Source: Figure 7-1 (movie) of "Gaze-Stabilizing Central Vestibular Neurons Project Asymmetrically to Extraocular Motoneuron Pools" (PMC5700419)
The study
The authors use larval zebrafish to relate the anatomy of a genetically defined set of central vestibular (balance) neurons in the hindbrain to eye movements and posture, using tracing, ablation, light activation and modelling.

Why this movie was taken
It is a sample trial of collective light activation. The fish, Tg(-6.7FRhcrtR:gal4VP16); Tg(14xUAS-E1b:hChR2(H134R)-EYFP), expresses the light-gated channel channelrhodopsin-2 in the labelled vestibular neurons. It is also an atoh7 mutant lacking retinal ganglion cells, hence blind, to exclude visual responses to blue light. The larva is held in agar with the left eye freed; a 473 nm laser fibre sits above the head. The single greyscale view shows the left eye. The grey box is drawn by tracking software; its tilt is the real-time estimate of the eye's torsional angle. The caption gives 3.6 s, with a 100 ms flash at 1.2 s marked by a cyan circle (180 frames). No printed clock or scale bar.

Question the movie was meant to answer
Does the eye's position or orientation change around the flash, and if so how, when and for how long?

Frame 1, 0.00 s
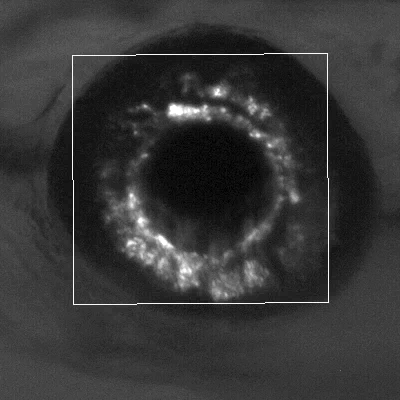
The larva's left eye is the output end of a balance reflex. In vertebrates, utricular hair cells sense tilt relative to gravity and excite vestibular afferents. Central vestibular neurons in the hindbrain relay this signal to extraocular motor neurons, whose muscles counter-rotate the eye. Because a fish's eyes face sideways, nose-up or nose-down pitch calls for torsion, a roll of the globe about its line of sight, driven by the oblique and vertical rectus muscles.

The experiment bypasses the ear: blue light should open channelrhodopsin-2, a cation channel, and depolarize the labelled vestibular neurons together, testing whether their combined activity can move the eye. Without retinal ganglion cells, this fish has no retinal output to the brain, so an image-driven response is excluded, though deep-brain photoreception is not.

The eye is now in its pre-flash baseline, 1.2 s before stimulation. Its dark pupil is ringed by patchy, bright reflections, probably from guanine crystals in iris iridophores, over darkly pigmented tissue. These patches turn with the globe, so they reveal torsion that a round pupil would hide. The tracking box lies almost level, a fraction of a degree off, giving the reference orientation; one frame cannot show whether the eye is stationary.

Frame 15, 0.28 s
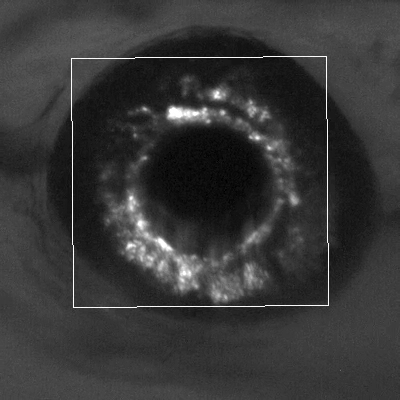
Before the flash the eye is not quite still, but it is hardly rolling. Over about 0.3 s the globe creeps a few percent of a pupil diameter toward its most heavily reflective iris margin, carrying pupil and iridophore patches together. The tracking box follows, and its tilt changes by only a fraction of a degree, too little to count as a torsional movement.

Nearby skin folds shift much less, so the globe is probably moving within its socket rather than the whole head drifting, though slight movement in the agar is not excluded. The creep is gradual, with no saccade-like jump. It could reflect slow changes in extraocular muscle tone, perhaps recovery from an earlier trial, but the frames cannot tell these apart.

Since channelrhodopsin-2 has not yet been driven, this is background motion. A flash response should stand out as faster roll, locked to the light.

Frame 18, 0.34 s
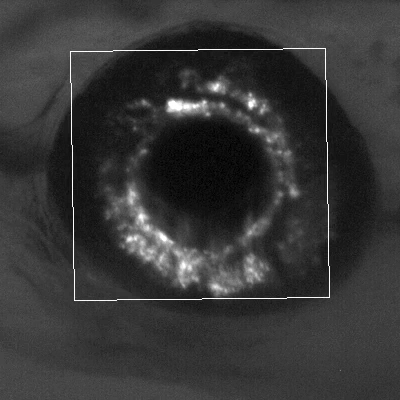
The eye now makes a faster, spontaneous movement, well before channelrhodopsin-2 is driven. In 0.06 s the globe first slips slightly noseward, then lifts by about 5–6% of a pupil diameter away from the broad reflective patch on its iris, which is dorsally if dorsal is up in this view. Each step is larger than the last. The earlier slow creep was therefore only part of the background motion.

The pupil, iridophore patches and dark outline of the eye travel together, while skin behind the eye hardly moves. That fits displacement of the whole globe within its orbit better than movement of the head, and better than a simple vertical gaze rotation, which should carry the pupil across a fairly stable outline. A brief extraocular muscle contraction or something pressing on the orbit from below could each cause it; neither is visible.

Torsion stays minor: the box tilts only about 0.3° further, and the iridophore patches turn by the same amount. Large translation with little roll is not the pattern expected of a pitch-driven vestibular response.

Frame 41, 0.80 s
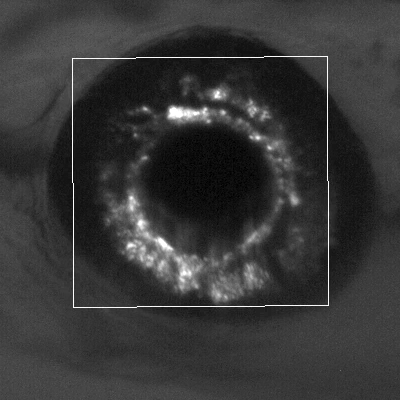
The eye is recovering from its spontaneous movement, still about 0.4 s before channelrhodopsin-2 is driven. The globe returns toward its broad reflective iris margin by 5–6% of a pupil diameter, undoing essentially all of the earlier lift. The return is fastest in the first 0.1 s or so, then slows to a creep that has not fully stopped.

This fast-then-slow course suggests passive recoil of stretched orbital tissue and relaxing extraocular muscle, with more than one timescale. Active muscle pull is not excluded. The dark outline of the eye shifts back with the pupil, so the whole globe is settling in its orbit.

The globe also unwinds by 0.3–0.5°, nearly all within 0.06 s, and the iridophore patches confirm this small roll. Each part of the lift is therefore reversed, translation slowly and roll quickly. The eye is almost level again, with slow drift as its background.

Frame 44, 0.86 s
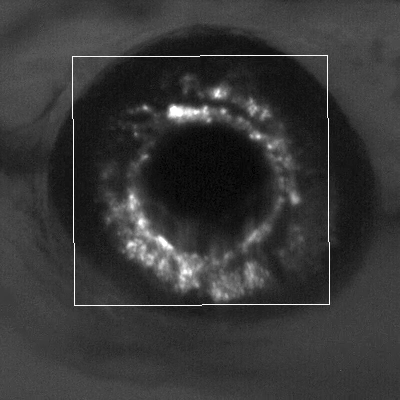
The eye reverses its slow return and begins a second small spontaneous movement, still about 0.4 s before channelrhodopsin-2 is driven. After a near-still 0.02 s, the globe moves away from its broad reflective iris margin by roughly 1% of a pupil diameter, with pupil and iridophore patches travelling together. This is the direction of the earlier lift, though much smaller so far, and it comes about half a second after it.

Passive recoil alone would not readily explain the reversal, so some active force has probably returned. Body movement, co-contracting extraocular muscles, or a recurring push on the orbit from jaw or gill-cover muscles could each do this; one repeat cannot separate them.

Torsion hardly participates: the tracked angle changes by about 0.1°, within tracking uncertainty. The baseline therefore includes repeated translations with little roll, which makes torsion the cleaner readout for the flash.

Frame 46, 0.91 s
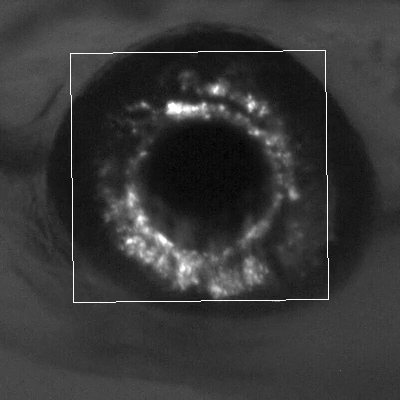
The eye's second spontaneous movement develops as a small twitch followed by a large lift, still nearly 0.4 s before channelrhodopsin-2 is driven. The globe first rebounds by about 1% of a pupil diameter toward its broad reflective iris margin and slips noseward, then within the next 0.02 s moves about 4% the opposite way. So the displacement noted at 0.86 s was a brief forerunner, not the smooth start of a jump.

The dark eye outline shifts in the same direction as the pupil, while skin behind the eye barely moves. The force therefore displaces the globe within its orbit rather than carrying the whole head. Extraocular muscles, or jaw and gill-cover muscles acting beneath the orbit, are possible sources; none is in view.

The globe also rolls by 0.2–0.3°, with the iridophore patches agreeing. The first lift, at about 0.34 s, carried a similar roll in the same sense. Spontaneous movement therefore produces a little torsion of its own, which a flash response must clearly exceed.

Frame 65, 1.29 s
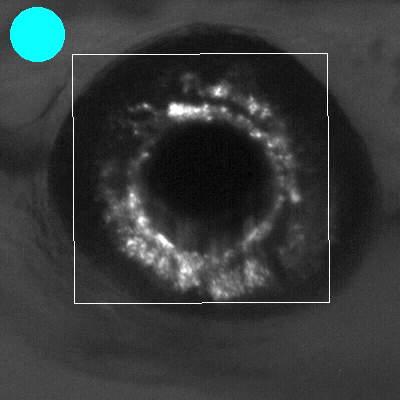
Channelrhodopsin-2 is just beginning to be driven, and the eye has made no torsional response. The flash marker is absent 0.02 s earlier, so the light has been on for at most about that long, starting slightly later than the nominal 1.2 s. In other neurons this channel opens within milliseconds, so the vestibular neurons may already be depolarizing. Their spikes must still cross to motor neurons and muscle, and tension must turn a viscously damped globe.

Before the light, the second spontaneous lift ran its course. The globe rose about 1.5% of a pupil diameter further by 0.93 s, with about 0.5° of roll in all. It unwound within about 0.04 s and crept back toward its broad reflective iris margin by about 4%, as in the earlier recovery. The eye thus meets the flash level.

It does not meet it quite still. In the last 0.02 s the globe moves about 1.3% of a pupil diameter away from that margin, iridophore patches included, with no measurable roll. A similar small twitch preceded the lift at about 0.9 s, so a third spontaneous lift may be starting just as the light comes on. With so little time for neural relay and muscle tension, this is probably background, not a response.

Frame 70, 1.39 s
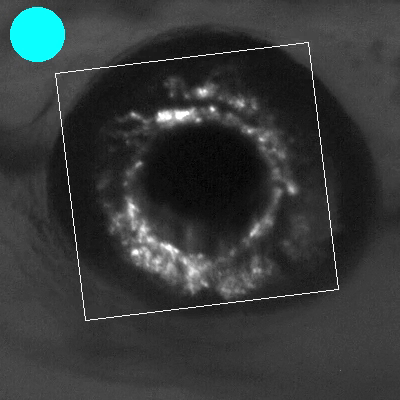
The light-driven vestibular neurons are now very probably turning the eye. Roll stays within about 0.1° of baseline until 1.35 s, then increases by about 1.4° in 0.02 s and a further 5° in the next 0.02 s, reaching roughly 7° while the flash marker is still on. The iridophore patches turn with the tracking box, so this is torsion within the orbit.

A third spontaneous lift overlaps the response. Between 1.31 and 1.35 s the globe rises about 4% of a pupil diameter, after the same twitch and rebound that opened the previous lift and about 0.4 s later. That lift carries the usual trace of roll; the fast torsion follows it and is more than ten times larger than any earlier roll. The coincidence slightly blurs the onset but cannot supply the size.

Torsion becomes clear 0.06–0.10 s after the marker's onset, probably reflecting neural relay, muscle activation and the eye's viscous load.

With nose left and dorsal up, the layout of the study's companion trial in which the snout is visible, the dorsal pole rolls noseward. That would counter a nose-up tilt and suggests pull by superior oblique and inferior rectus, the eyes-down muscles in larval zebrafish (PMC11578587), though no muscle is visible.

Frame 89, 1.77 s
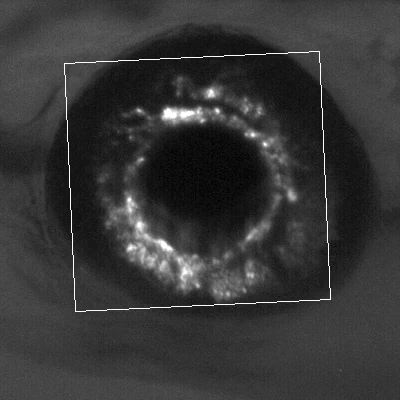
The light-driven torsion has peaked and reversed, and the eye is rolling slowly back toward its pre-flash orientation. The peak was the 7° reached at 1.39 s, in the last 0.02 s for which the flash marker shows. Roll drops to about 6° by 1.43 s, then shrinks at a nearly constant 10–11° per second, through 5° at 1.53 s and 4° at 1.61 s to 2.6° at 1.77 s. The iridophore patches turn back around the pupil, so this is again rotation within the orbit.

The fastest part of the rise ran at about 260° per second, some 25 times faster, which suggests brief active pull followed by a much slower release. A single passive recoil should slow as it nears rest, and this near-straight decline does not. Gradually fading motor drive may therefore be shaping the return along with muscle and orbital elasticity. Channelrhodopsin-2 closes within tens of milliseconds in other neurons, so lingering current cannot easily set this pace. Otolith signals still reporting an unchanged head tilt could also help restore the eye.

The globe also settles about 3% of a pupil diameter toward its broad reflective iris margin until 1.73 s. It then slips noseward and reverses, so a further spontaneous lift is probably beginning.

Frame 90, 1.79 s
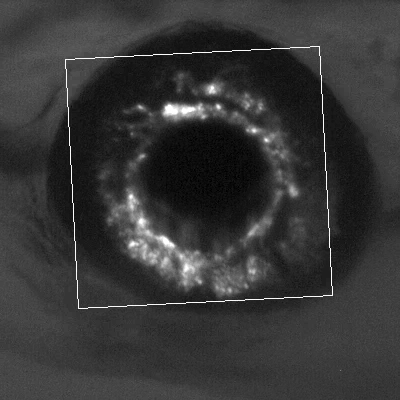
The eye's smooth return is interrupted by a spontaneous lift of the globe, already starting by 1.77 s, rather than by a second vestibular response. In 0.02 s the whole globe shifts by about 3% of a pupil diameter away from its broad reflective iris margin, the direction of the earlier lifts. Pupil, iridophore patches and dark outline travel together while skin behind the eye hardly moves, so the globe is being pushed up within its orbit, not carried by the head.

The lifts have now reached their tops at about 0.34, 0.93, 1.35 and 1.79 s, twice before the flash, once during it and once after. Their similar shape and spacing of 0.4–0.6 s favour a repeating process over chance struggles. Jaw and gill-cover pumping or the heartbeat, which runs at 2–3 Hz in zebrafish (PMC8533103), could press on the orbit; neither is visible.

Torsion stops falling and rises about 0.3°, to nearly 3°, and the iridophore patches turn as well. The lifts before the flash carried the same small roll in the same sense, so this belongs to the lift. The flash ended about 0.4 s ago.

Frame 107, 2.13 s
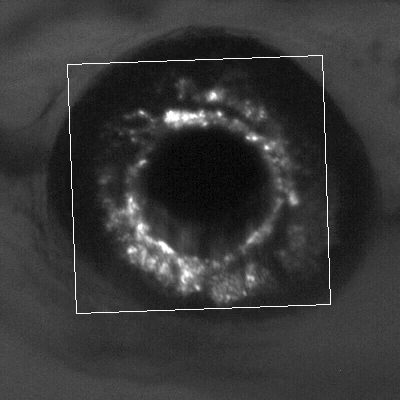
The eye settles after the lift, and its light-driven roll almost stops unwinding. Roll falls from about 3° to 2.3° by 1.83 s, as the small extra roll of the lift disappears. It then changes very little, easing only to about 2.1° by 2.13 s, under 1° per second where it had been 10–11° per second before the lift. A single exponential return would have slowed gradually; this one breaks abruptly, about 0.4 s after the flash.

One reading is that fading motor drive set the earlier pace and has now ended, leaving slow viscoelastic muscle and orbital tissue to carry the tail. The break falls on the lift itself, however, so mechanical disturbance of the orbit could also have shifted the eye. Weak residual motor drive is a third possibility.

The globe meanwhile moves about 5% of a pupil diameter toward its broad reflective iris margin at a fairly steady pace, back to where it stood before the lift began. The dark outline shifts with it, so the whole globe is sinking back in the orbit. No new rapid roll appears.

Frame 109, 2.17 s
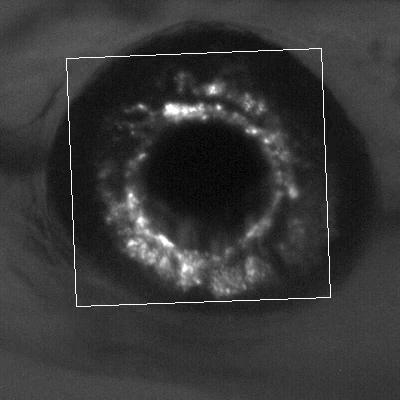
The globe is lifted again within its orbit, while its residual light-driven roll stays almost unchanged. The slow settling reverses. In 0.04 s the globe slips noseward and moves about 5% of a pupil diameter away from its broad reflective iris margin, in two similar steps. The dark eye outline shifts with the pupil and iridophore patches, but skin behind the eye barely moves. This argues against a struggle that swings the whole head and for a local push on the orbit, or extraocular co-contraction.

The lift comes a little under 0.4 s after the last one and repeats its shape, which again suggests a recurring process such as jaw and gill-cover pumping or the heartbeat, neither of which is visible.

Torsion rises by at most about 0.2°, from 2.1°. The lingering roll therefore survives a sizeable displacement, suggesting that orbital forces which translate the globe need not reset its torsion. Similar lifts occurred before the flash, and this one comes more than 0.7 s after it ended, so it is probably spontaneous rather than a late vestibular response.

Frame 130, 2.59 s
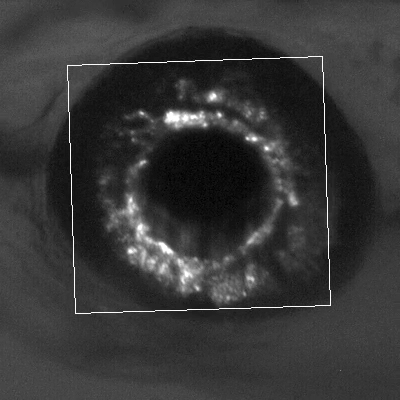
The eye recovers from the lift while its light-driven torsion relaxes very slowly. The displacement at 2.17 s did not carry on as a sustained drive: by 2.25 s the globe had stopped advancing and was starting back. It then returned by 5–6% of a pupil diameter toward its broad reflective iris margin, steadily at first and more slowly after about 2.45 s. The dark outline comes with it, as expected if a brief push ended and the orbit recoiled. No repeated shaking is evident.

Roll dips to about 1.8° as the lift ends, recovers to about 2.2°, and finishes near 1.9°. This small dip after a lift also followed those before the flash, so it belongs to the lift rather than to the light response. At nearly 1.2 s after the flash, roughly a quarter of the 7° seen at 1.39 s therefore remains. This strengthens the case for a slow component after the fast return, probably viscoelastic muscle and orbital tissue, although weak residual motor tone or a slightly altered resting orientation would look similar.

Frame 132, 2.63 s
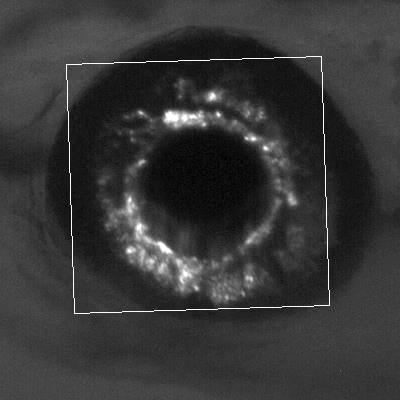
The eye is almost at rest, but the next lift is probably beginning. Over this 0.04 s the globe slips about 1% of a pupil diameter noseward, and its return toward the broad reflective iris margin has stopped. The iridophore patches move with it rather than turning around the pupil. The same noseward slip came just before the lifts at about 1.79 and 2.17 s, and before the first lift ahead of the flash. It is therefore more likely the opening of a recurring push than tissue still settling, though the main movement has not yet come.

Torsion stays at about 1.8–1.9°, unchanged within tracking uncertainty. At 1.2 s after the flash, the eye therefore remains slightly rolled in the light-driven direction. So short an interval cannot show whether this residue is slow viscoelastic recovery, weak motor tone or a new resting orientation, but it does show no fresh vestibular-like roll.

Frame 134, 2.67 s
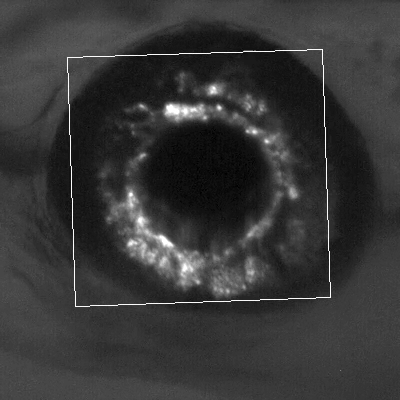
The globe is lifted again within its orbit, without adding vestibular-like roll. In 0.04 s it moves about 5% of a pupil diameter away from its broad reflective iris margin, 3–4% in the first 0.02 s and 2% in the next, so it may already be slowing. The dark eye outline shifts the same way, while skin behind the eye stays nearly still. The noseward slip at 2.63 s therefore now looks like the start of this movement.

Torsion stays at 1.8–2.0°, unchanged within tracking uncertainty. The small residual roll again survives a whole-eye displacement.

This lift repeats those that topped out around 1.79 and 2.17 s, some 0.4–0.5 s apart, and those before and during the flash. Each is a noseward slip, a fast lift and a slow return. Such regularity and fixed shape fit jaw and gill-cover pumping or the heartbeat better than irregular swim bouts, which should also move the head. The heart, jaw and tail are all out of view, and co-contracting extraocular muscles could contribute. The pre-flash lifts still argue against a specific light response.

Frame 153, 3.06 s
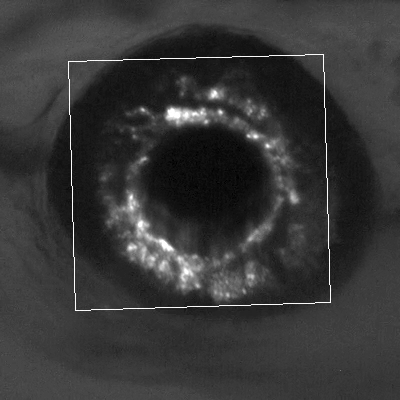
The lift has ended and the eye is recoiling, while the last of its light-driven roll eases down a little further. The movement seen starting at 2.67 s went almost no further. By about 2.8 s the globe was returning toward its broad reflective iris margin, and it has since come back about 3% of a pupil diameter. The dark outline comes with it, as after the two earlier post-flash lifts, so a brief push followed by orbital recoil remains the best reading. A slight backward twitch in the last 0.02 s may herald the next lift.

Torsion drops about 0.4° as the lift ends, partly recovers, and then holds near 1.6°, about 0.3° below its level before the lift. The iridophore patches turn back with it, so this is real unwinding. The residue is still relaxing at least 1.6 s after the flash. Decay since 2.13 s implies a time constant of several seconds if it leads back to level. Passive viscoelasticity could suffice, but weak motor tone that fades slowly would look the same.

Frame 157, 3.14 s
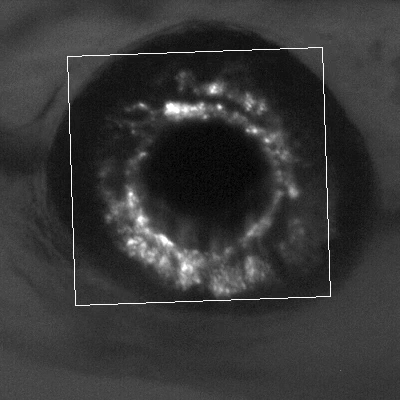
The globe is lifted a fourth time since the flash, with the small roll that usually goes with it. Recoil toward the broad reflective iris margin first continued by 1–2% of a pupil diameter and stalled, as the globe slipped noseward. After 3.10 s it reversed, lifting 3–4% in 0.02 s and 2% in the next, so the push may already be slowing. The dark outline follows, while skin behind the eye barely moves, indicating force on the globe within its orbit; extraocular co-contraction remains possible.

This lift comes a little under half a second after the previous one. Similar spacing, direction and shape strengthen the case for a rhythm such as jaw and gill-cover pumping or the heartbeat, although neither is in view.

The box tilts from about 1.7° to 2.0° and the iridophore patches turn by a similar 0.3°. Lifts before the flash carried the same small roll, so it is a mechanical part of the lift. More than 1.7 s after the light ended, there is no sign of renewed vestibular drive.

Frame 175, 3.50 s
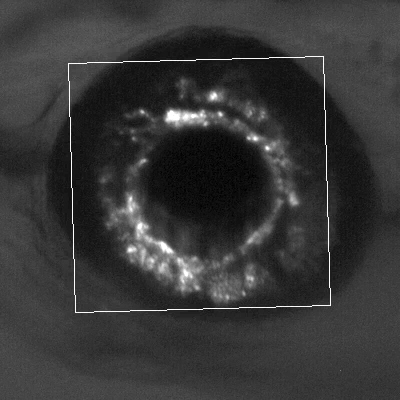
The eye recoils from its fourth post-flash lift, leaving a small roll that relaxes only slightly. The lift seen at 3.14 s is largely over by 3.20 s. The globe then returns 5–6% of a pupil diameter toward its broad reflective iris margin, fastest at first and slower later. The dark outline follows, again fitting a brief push followed by elastic recoil of orbital tissue.

The small roll added by the lift reverses within 0.06 s. Roll undershoots to about 1.4° and settles near 1.6°, and the iridophore patches turn the same way. They place the eye only 0.1–0.2° nearer level than before the lift, at least 2 s after the flash ended.

In this trial, driving the labelled neurons was followed by torsion within 0.1 s, mostly reversed within half a second. The remaining offset could be very slow viscoelasticity, residual motor tone or a shifted resting orientation; one trial cannot separate them.

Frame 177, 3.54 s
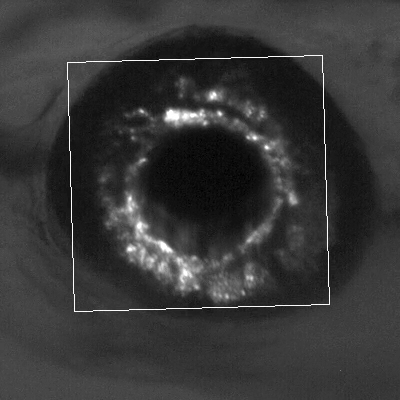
The eye is almost at rest, still slightly rolled in the light-driven direction and showing no new vestibular-like movement. Over 0.04 s the globe shifts by less than 1% of a pupil diameter, and the iridophore patches keep their orientation around the pupil. Torsion holds at about 1.6°, so at least 2 s after the flash any remaining recovery is too slow to detect here, whether the residue comes from viscoelastic tissue, weak motor tone or a changed resting orientation.

The small shift is noseward and has stopped the globe's slow return, as it did at 2.63 s just before the third lift. With the last three lifts some 0.4–0.5 s apart, another would be due about now. The globe has not yet made the fast movement that marked the others, however, so this may only be settling tissue.

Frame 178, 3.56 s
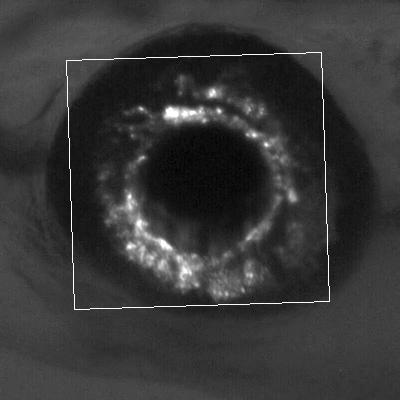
The globe is lifted for a fifth time since the flash, again with little sign of vestibular-like roll. In 0.02 s it moves about 2% of a pupil diameter away from its broad reflective iris margin. The dark outline follows, so force is reaching the globe as a whole. The noseward shift at 3.54 s was probably its onset.

This lift begins about 0.45 s after the last one. Five lifts at roughly 0.4–0.5 s intervals, all in the same direction and each a fast rise followed by slow recoil, make a rhythm of about 2 per second. Jaw and gill-cover pumping, or the heartbeat, which in zebrafish runs at about 2–3 Hz (PMC8533103), could press the globe from beneath in this way, although neither is visible.

Torsion reads about 1.8°, some 0.2° higher, as expected for the start of a lift. The small light-direction residue therefore persists, with no renewed vestibular drive evident.

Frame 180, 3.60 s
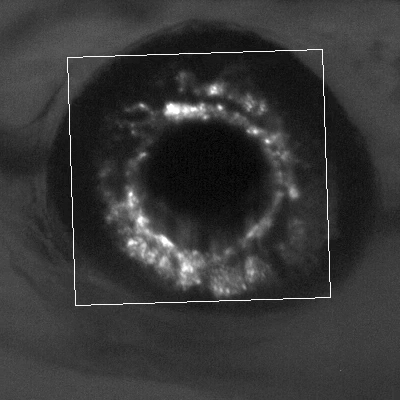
The eye completes most of its fifth post-flash lift. The globe moves another 1.5% or so of a pupil diameter in 0.02 s, then about 1% in the next, so the movement is already slowing after roughly 5% in all. The dark outline moves with the pupil while skin behind the eye stays nearly still, so the globe is being pushed within its orbit rather than carried by a rocking head. Lifts topped out at about 0.34 and 0.93 s before the flash, and near 1.35 s during it, at much the same spacing. That favours an ongoing, light-independent rhythm such as jaw and gill-cover pumping or heartbeat, though neither is visible.

Torsion holds at about 1.8°, which includes the 0.2–0.3° that each lift adds. The trial therefore ends with two separable motions: recurring displacement with a trace of roll, and one fast torsion after the labelled vestibular neurons were driven, which mostly unwound within half a second. Whether its small residue is slow viscoelasticity, motor tone or a shifted resting orientation remains unresolved.

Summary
In vertebrates, vestibular neurons turn head-tilt signals from the ear into commands for eye muscles. Here light drives those neurons directly in a blind larva, bypassing the ear. Before the flash, the eye sits about 0.5° from level and the whole globe is twice lifted in its orbit (tops at 0.34 and 0.93 s), with at most about half a degree of roll. The flash marker shows from 1.29 to 1.39 s, and a third lift happens to overlap it (top at 1.35 s). The globe then rolls within its socket, from near baseline at 1.35 s to a peak of about 7° at 1.39 s. This is presumably eye-muscle pull commanded by the vestibular neurons. Roll then unwinds at a nearly constant 10–11° per second, to 5° at 1.53 s and 2.6° at 1.77 s, and from about 1.83 s it falls only about half a degree per second. Five more lifts follow (tops near 1.79, 2.17, 2.67, 3.14 and 3.60 s), each carrying up to about 0.3° of roll. The eye ends near 1.8°, or 1.6° between lifts, a little over 1° from where it started.

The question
Yes: the eye's torsional orientation changes clearly after the flash. Roll begins 0.06–0.10 s after marker onset and peaks about 6.5° above baseline at 1.39 s, while the marker is still on. Most of it unwinds by about 1.8 s, but a small offset lasts to 3.60 s. Iridophore patches turn with the tracking box, so this is real rotation. Position also shifts, but in a rhythm that precedes the flash.

The movie answers size, direction in view and timing clearly, but the cause only partly: one trial without an opsin-negative control cannot exclude deep-brain photoreception or heating.

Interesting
1. Roll returns at near-constant speed, then slows about twentyfold at 1.83 s, with just over 1° left at 3.5 s. A single passive recoil would not do this. In the study's companion trial with pan-neuronal channelrhodopsin-2, an eye rolled by about 6° fell to 2° in roughly 0.05 s, so eye mechanics need not be this slow. Fading motor drive is therefore plausible here, although active antagonist pull could speed the companion eye. The late residue could be slow viscoelasticity, weak motor tone or a new resting orientation. Motor neuron imaging and muscle paralysis after the flash would help.

2. The globe is lifted away from its broad reflective iris margin about twice per second, before, during and after the flash, while skin behind the eye hardly moves. That argues against struggling and suggests jaw and gill-cover pumping or heartbeat (2–3 Hz in zebrafish, PMC8533103); fairly confident that it is independent of the light. Filming heart and jaw together, or blocking neuromuscular transmission, which should spare the heartbeat, would separate these.

3. Collective activation gives one strong roll direction rather than cancelling. With nose left and dorsal up, as in the companion trial, it counters nose-up tilt, suggesting that this population favours superior oblique and inferior rectus, the eyes-down muscles (PMC11578587). Confidence is moderate, since the snout is not in this view. Imaging activity in identified motor neurons, and repeating in opsin-negative siblings, would test it.

